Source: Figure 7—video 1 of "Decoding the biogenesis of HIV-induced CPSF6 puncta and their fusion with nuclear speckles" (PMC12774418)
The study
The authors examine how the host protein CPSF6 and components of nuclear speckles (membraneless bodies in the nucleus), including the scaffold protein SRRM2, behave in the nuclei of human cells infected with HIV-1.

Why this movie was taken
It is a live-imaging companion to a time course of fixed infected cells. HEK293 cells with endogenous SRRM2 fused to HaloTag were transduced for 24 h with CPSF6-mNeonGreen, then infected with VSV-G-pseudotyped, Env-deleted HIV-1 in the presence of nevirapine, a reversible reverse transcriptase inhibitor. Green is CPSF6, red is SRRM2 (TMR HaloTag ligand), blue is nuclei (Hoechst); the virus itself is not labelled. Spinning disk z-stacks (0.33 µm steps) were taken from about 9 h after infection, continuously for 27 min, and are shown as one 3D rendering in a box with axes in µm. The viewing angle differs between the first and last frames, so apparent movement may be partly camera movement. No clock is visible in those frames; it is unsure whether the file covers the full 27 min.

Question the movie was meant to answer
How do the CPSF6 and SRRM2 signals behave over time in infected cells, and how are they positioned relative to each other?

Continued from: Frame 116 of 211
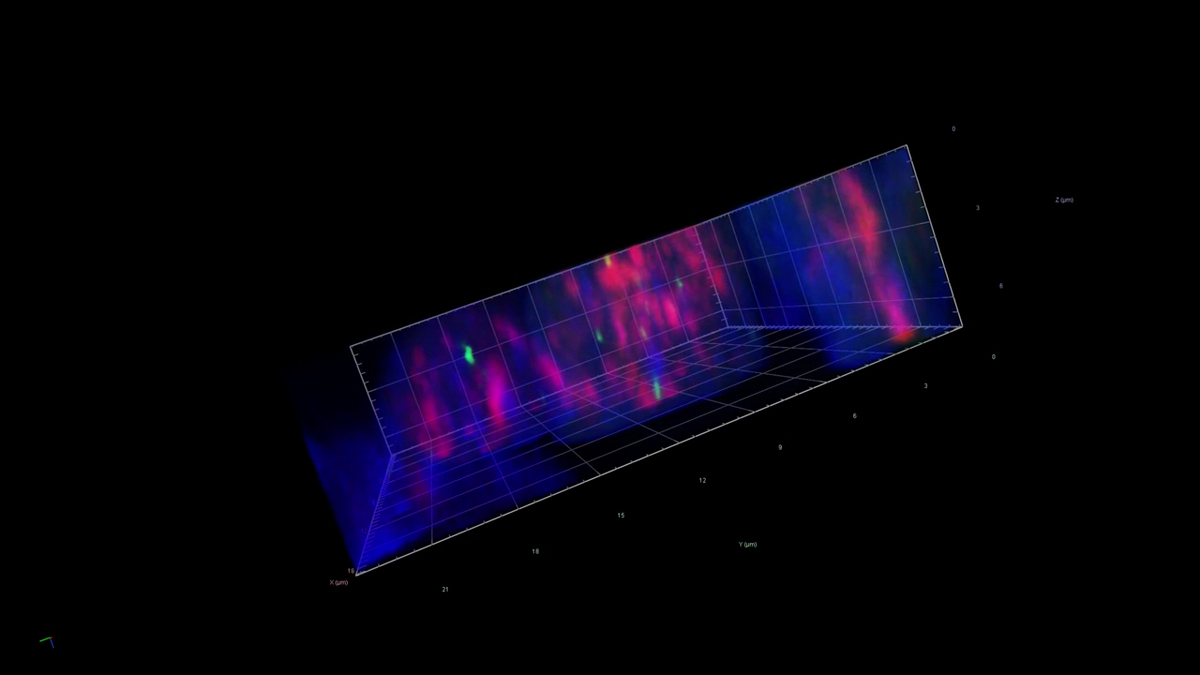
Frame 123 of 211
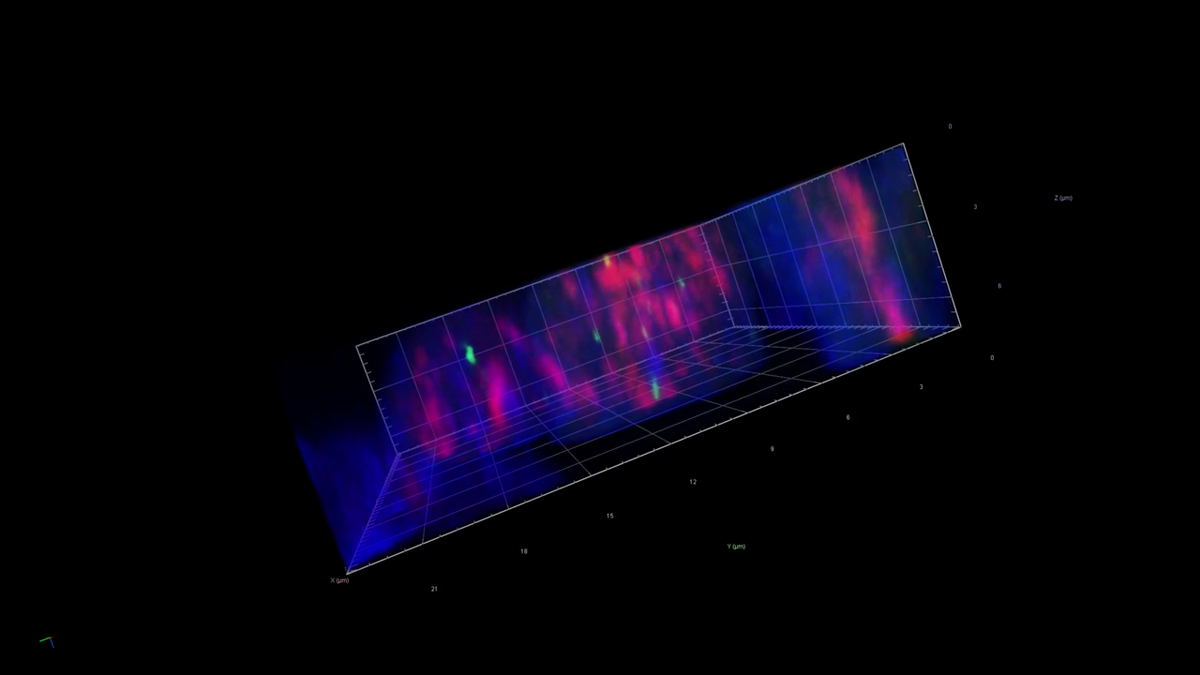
The CPSF6 bodies and SRRM2 speckles did not visibly reorganise. Shapes and brightness persist while the box turns by a few degrees, so this is probably still the time point that began at the last jump, and it cannot show how long the bodies last or how fast they move.

The spatial picture holds under the new angle. In the neighbouring nucleus, one small body stays in the gap beside the SRRM2 cluster and the other still overlaps it, with their separation widening only slightly, as expected for bodies at different depths. The slender body keeps its SRRM2 domain, and the rim focus still mixes its signal with the large speckle. A faint point of mixed signal also lies within the cluster, possibly a small CPSF6 assembly at a speckle, although overlap along the line of sight could produce it. The large kinked body remains clear of the nearest speckle.

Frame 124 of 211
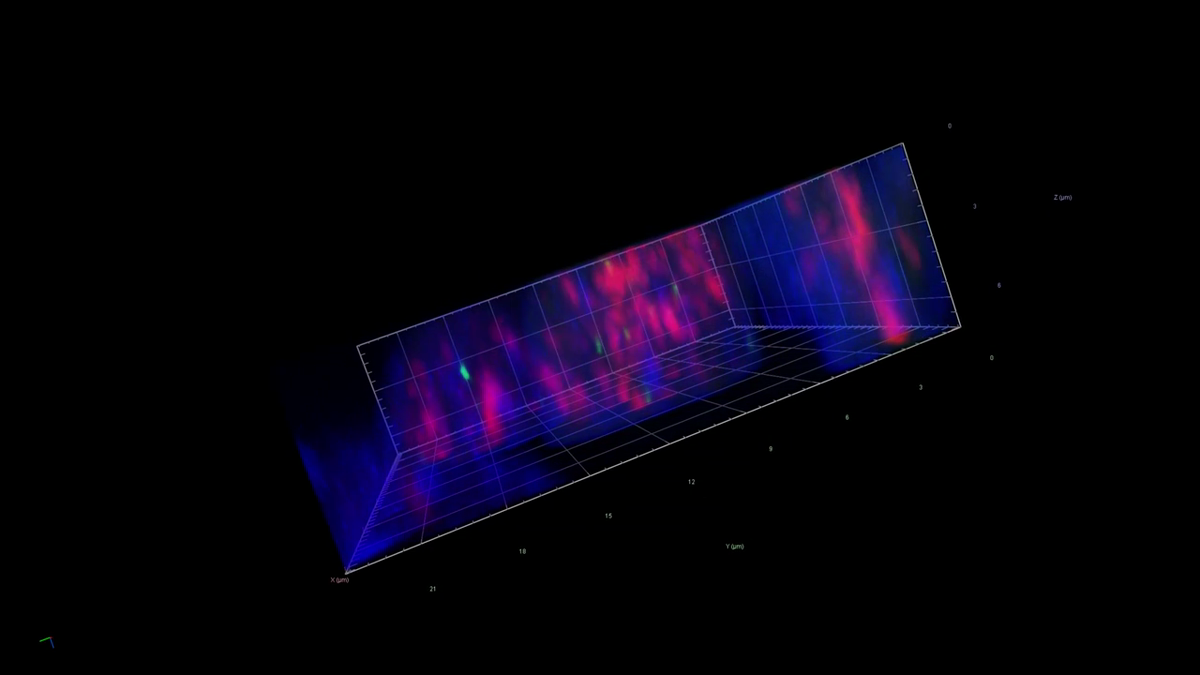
The system has moved to another time point: the box is almost still, yet the CPSF6 bodies have shifted, some of them further than the speckles. The large body moves roughly 1 µm, mainly along the depth axis, and becomes compact and oval. The adjacent speckle moves the same way by about half as much, so part of this is cell or stage drift and roughly half a micrometre is the body's own motion, probably through chromatin-limited space. It now lies beside the speckle's upper part, with a gap still between them. The chain of faint puncta in that gap is no longer distinct.

In the neighbouring nucleus, most bodies shift with the SRRM2 domains, but one of the two small bodies moves sideways by nearly 1 µm, toward its partner, which is the clearest independent movement there if it is the same body. The slender body loses about two thirds of its signal but remains against its SRRM2 domain. That loss exceeds the roughly one-quarter fall of the diffuse pool, so bleaching alone does not explain it, and the body is probably partly leaving the imaged depth. The large body dims by about as much as the pool, while the outlying small body keeps its brightness. No body is seen to merge with a speckle.

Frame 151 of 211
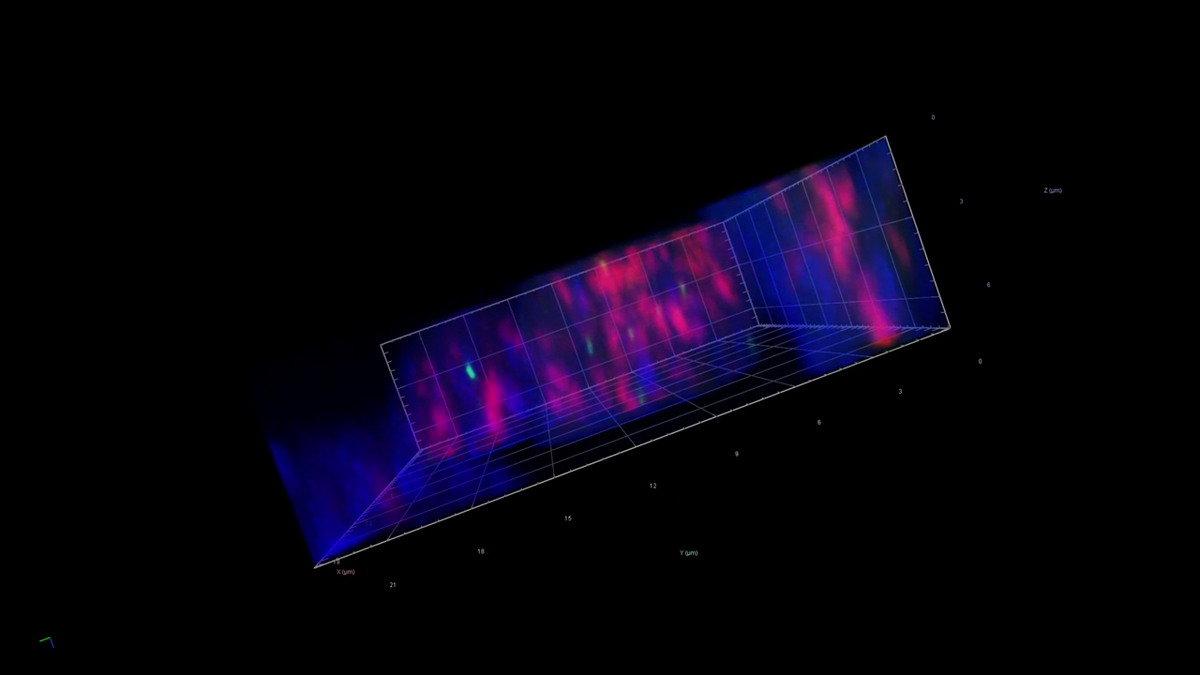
The CPSF6 bodies and SRRM2 speckles did not visibly reorganise. Each keeps its shape and brightness while the view turns smoothly, so this is probably still the time point that began at the last jump, with no new information on mobility or lifetime.

The turn mainly refines what is near what. In the nucleus with the large body, that body appears slightly closer to the upper tip of the neighbouring speckle, but gradually and without deforming, so this is probably a change in line of sight, not docking, and a gap remains.

In the neighbouring nucleus, the two small bodies draw farther apart. One lies clear of the main SRRM2 cluster, while the other now seems to sit among SRRM2 domains, so its earlier overlap may have been partly projection. The dim slender body stays against its SRRM2 domain, and the rim focus still mixes with the large speckle. Lasting apposition therefore remains best supported for the slender body.

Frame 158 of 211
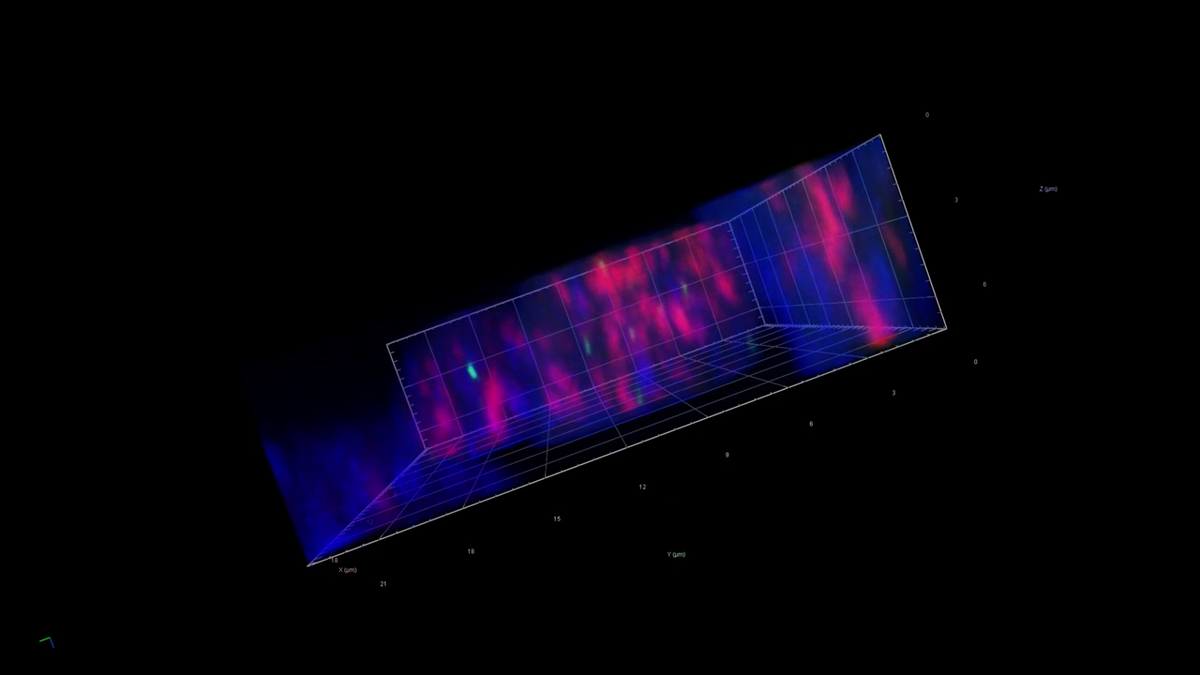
The CPSF6 bodies and SRRM2 speckles did not visibly reorganise. Each keeps its shape and brightness while the view turns a few degrees, so this is probably still the time point that began at the last jump.

The spatial reading holds. The large oval body stays in its own space beside the adjacent speckle, with a gap between them. In the neighbouring nucleus, the slender body remains against its SRRM2 domain, the rim focus still mixes with the large speckle, and of the two small bodies one lies clear of the main cluster and the other among SRRM2 domains.

The jumps so far have been evenly spaced, suggesting about seven time points in all. If the file spans the full 27 min, they would be roughly 4–5 min apart. The large body's 1 µm shift would then be slow enough for constrained motion, but brief contacts or fusions between samples could be missed.

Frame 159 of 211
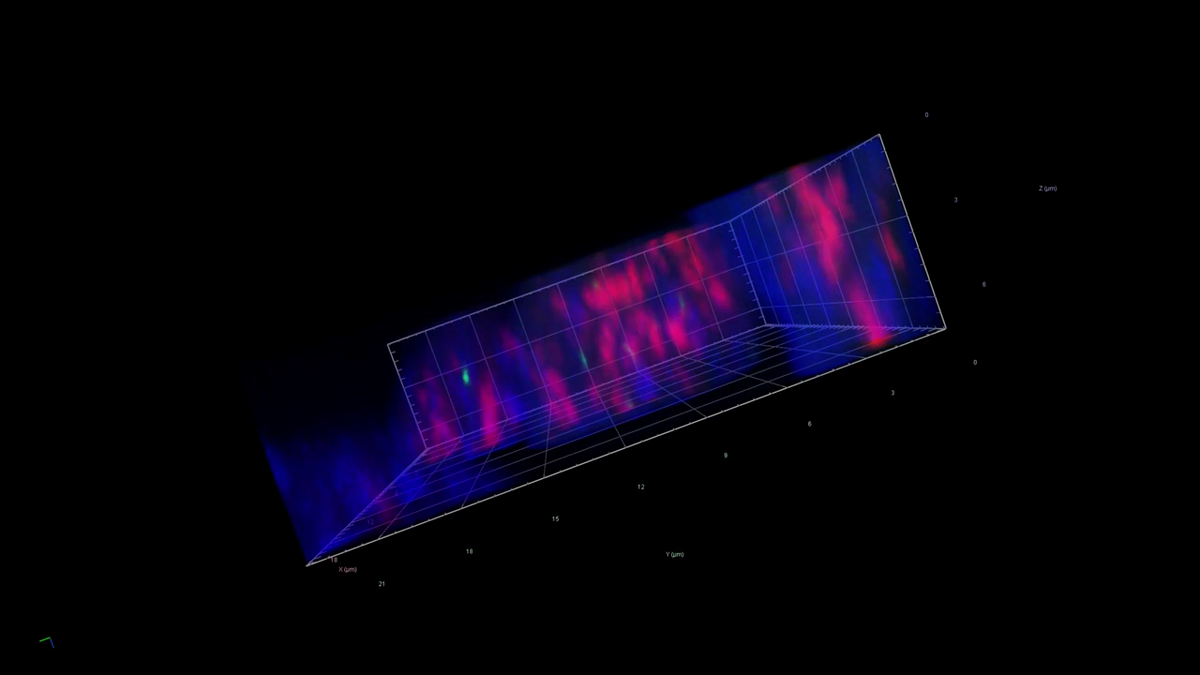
The system has reached another time point, and most of the change is shared. In the neighbouring nucleus, the CPSF6 bodies and SRRM2 domains shift together along the depth axis by roughly 0.7 µm, in the same direction as at the previous samplings, which points to progressive drift of cell or stage. This keeps their mutual arrangement: one small body stays outside the main speckle cluster, now more slender, while the other draws out into a faint oblique streak among SRRM2 domains. The large body and the adjacent speckle shift less, by about 0.3 µm together, and a gap still separates them. The body's earlier 1 µm shift has therefore not led to docking.

CPSF6 signal weakens in most bodies while SRRM2 stays bright. The large body loses about 30%, much like the diffuse pool, so its shrinking outline probably reflects bleaching more than disassembly. The slender body shrinks to a faint point on its SRRM2 domain, near the edge of the imaged depth, so it may be leaving the volume. The rim focus loses over half its signal despite moving inward, which that cannot explain; bleaching probably contributes, though CPSF6 loss remains possible. The outlying small body, by contrast, holds its signal. The speckle contact persists, but with less signal to judge it by.

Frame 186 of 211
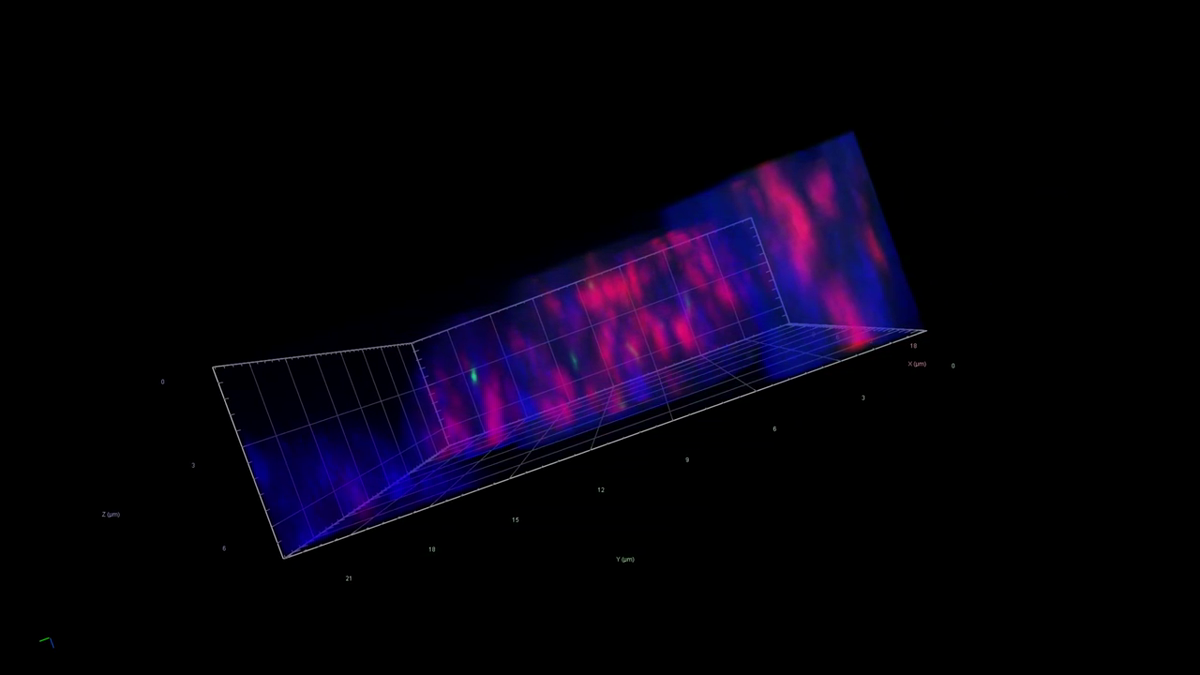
The CPSF6 bodies and SRRM2 speckles did not visibly reorganise. They keep their shapes and brightness while the view turns smoothly, so this is probably still the time point that began at the last jump, and it adds nothing on mobility or lifetime. The weakened CPSF6 signals neither recover nor fade further, so this interval cannot separate bleaching from real CPSF6 loss.

The turn does test positions. In the neighbouring nucleus, the slender small body draws farther from the main SRRM2 cluster, strengthening the case that it lies outside. Its partner stays among SRRM2 domains, so it is probably close to them in depth too. The faint remnant of the other slender body remains beside its SRRM2 domain. The large body lines up a little more closely with the adjacent speckle's upper tip, but a gap remains, and nothing indicates docking. CPSF6 bodies thus still range from speckle-associated to separate, without a visible transition between these states.

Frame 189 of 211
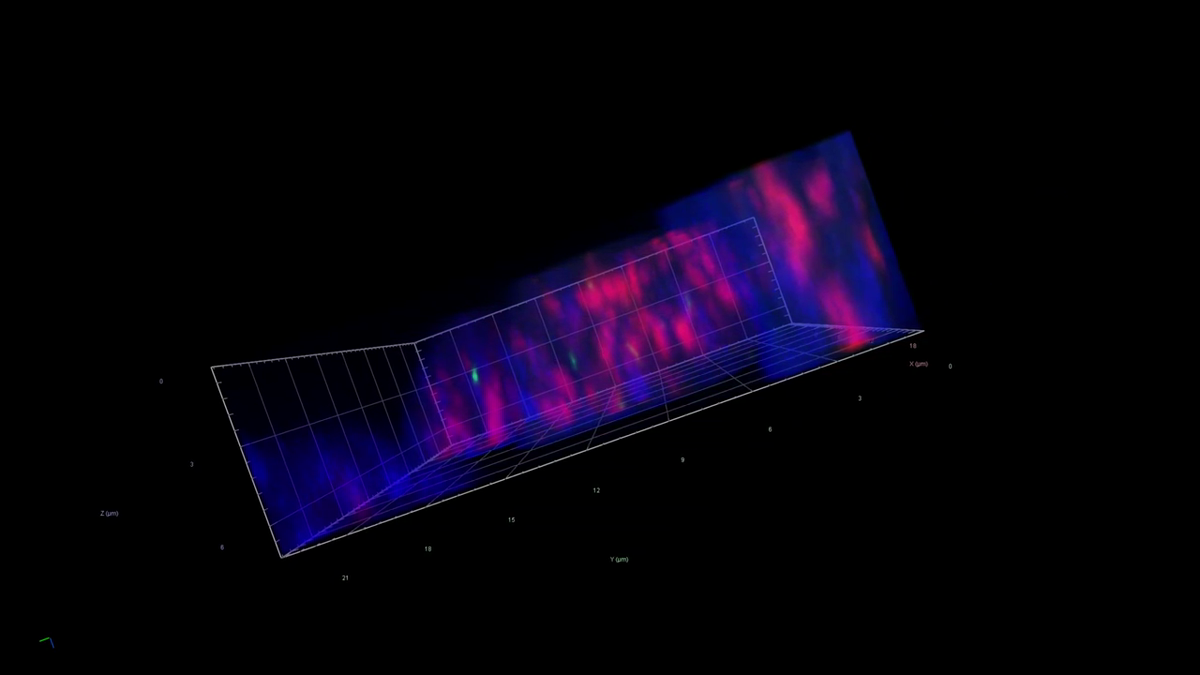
The CPSF6 bodies and SRRM2 speckles did not visibly reorganise. The view turns by only a degree or so, and every structure keeps its shape, brightness and neighbours, so this is almost certainly still the same time point. It cannot show whether the bodies are stable, exchanging CPSF6 or moving.

The large oval body still leaves a gap to the adjacent speckle. In the neighbouring nucleus, one small body remains outside the main SRRM2 cluster while its partner lies among SRRM2 domains, and the dimmed CPSF6 signals have neither recovered nor faded further. The turn is too small to test these depth relationships again, so the mixed picture of separate and speckle-associated bodies stands without new support.

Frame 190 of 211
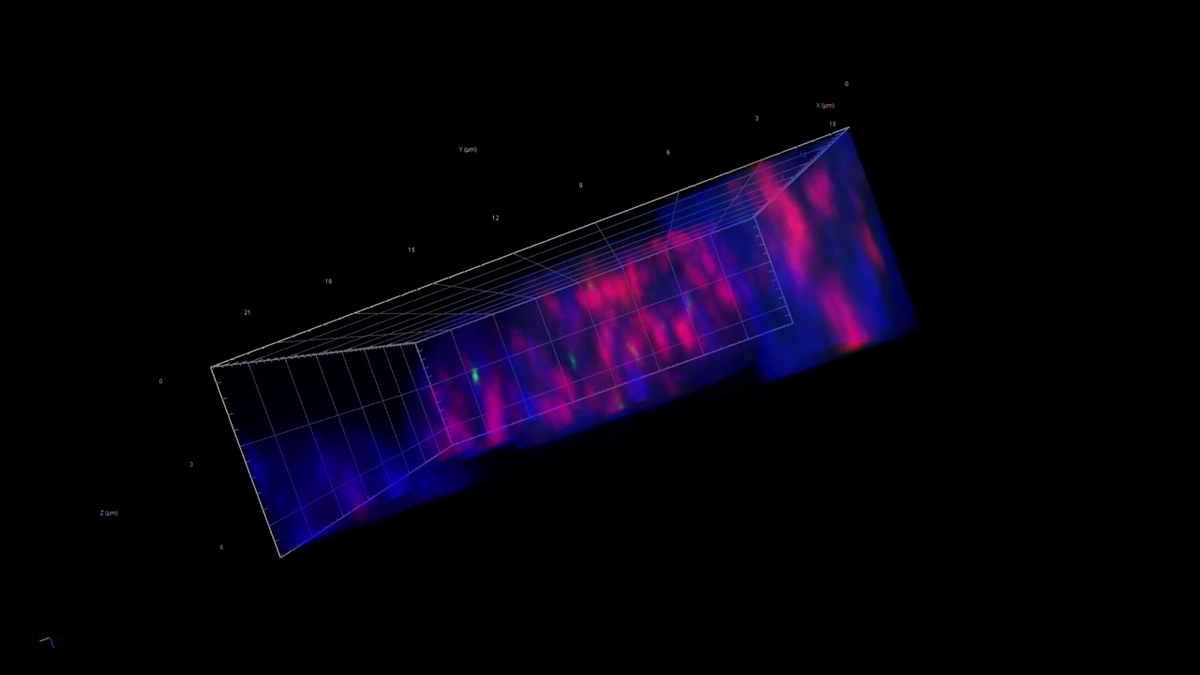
The CPSF6 bodies and SRRM2 speckles did not reorganise. Every body keeps its shape, brightness and neighbours, and only the reference grid switches from the lower to the upper face of the box as the view turns slightly. This is almost certainly still the same time point, so it says nothing about mobility or CPSF6 exchange.

The volume is now seen nearly side-on, so separations along the depth axis show well, while those along the line of sight are hidden. The gap between the large body and the adjacent speckle's upper tip is therefore probably real, and the body that lies outside the main SRRM2 cluster in the neighbouring nucleus is also credibly separate. Apparent contacts are less secure from this angle. With the grid no longer crossing it, the faint CPSF6 remnant is easier to see at the lower end of its SRRM2 domain, near the limit of the imaged volume, consistent with persistent apposition but not proof of it.

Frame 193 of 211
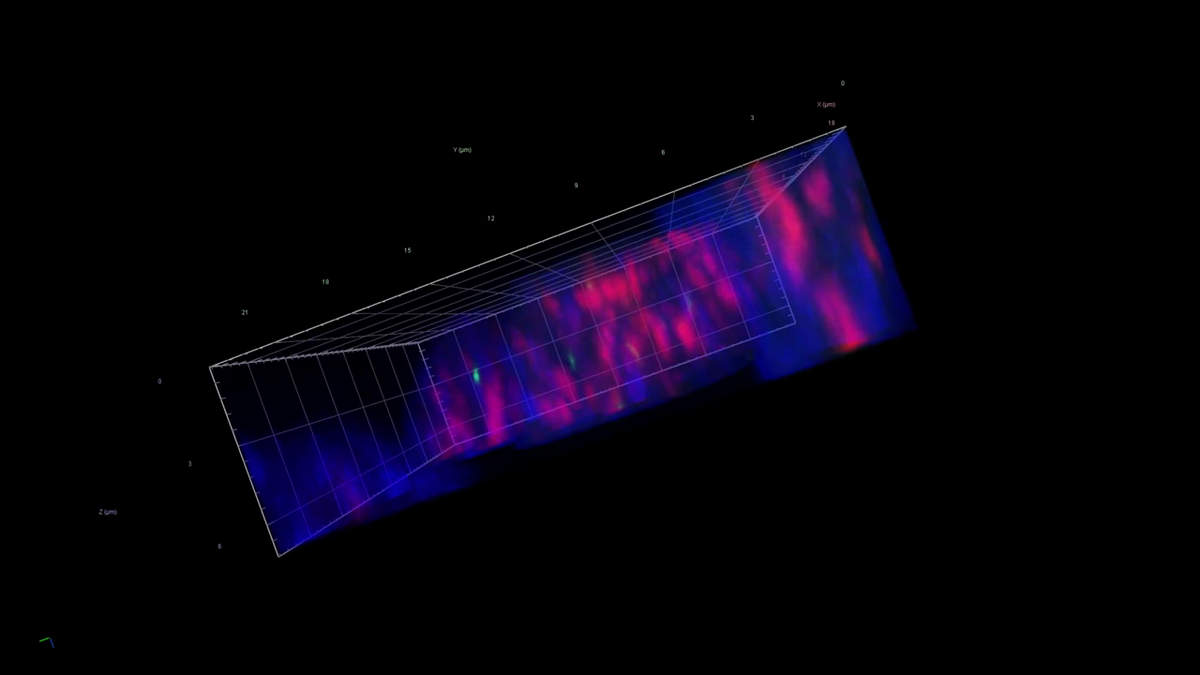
The CPSF6 bodies and SRRM2 speckles did not visibly reorganise. The view turns by only about a degree, and every body keeps its shape, brightness and neighbours, so this is almost certainly still the time point that began at the last jump. It therefore adds nothing about mobility, lifetime or CPSF6 exchange.

The large CPSF6 body remains separated from the adjacent speckle's upper tip. In the neighbouring nucleus, the slender body still lies outside the main SRRM2 cluster, and the faint CPSF6 remnant stays at the lower end of its SRRM2 domain. The turn is too small to retest these depth relationships. The unchanged dimness of the remnant is not evidence that CPSF6 has stopped leaving it, because no new sample of the cell appears to have been shown.

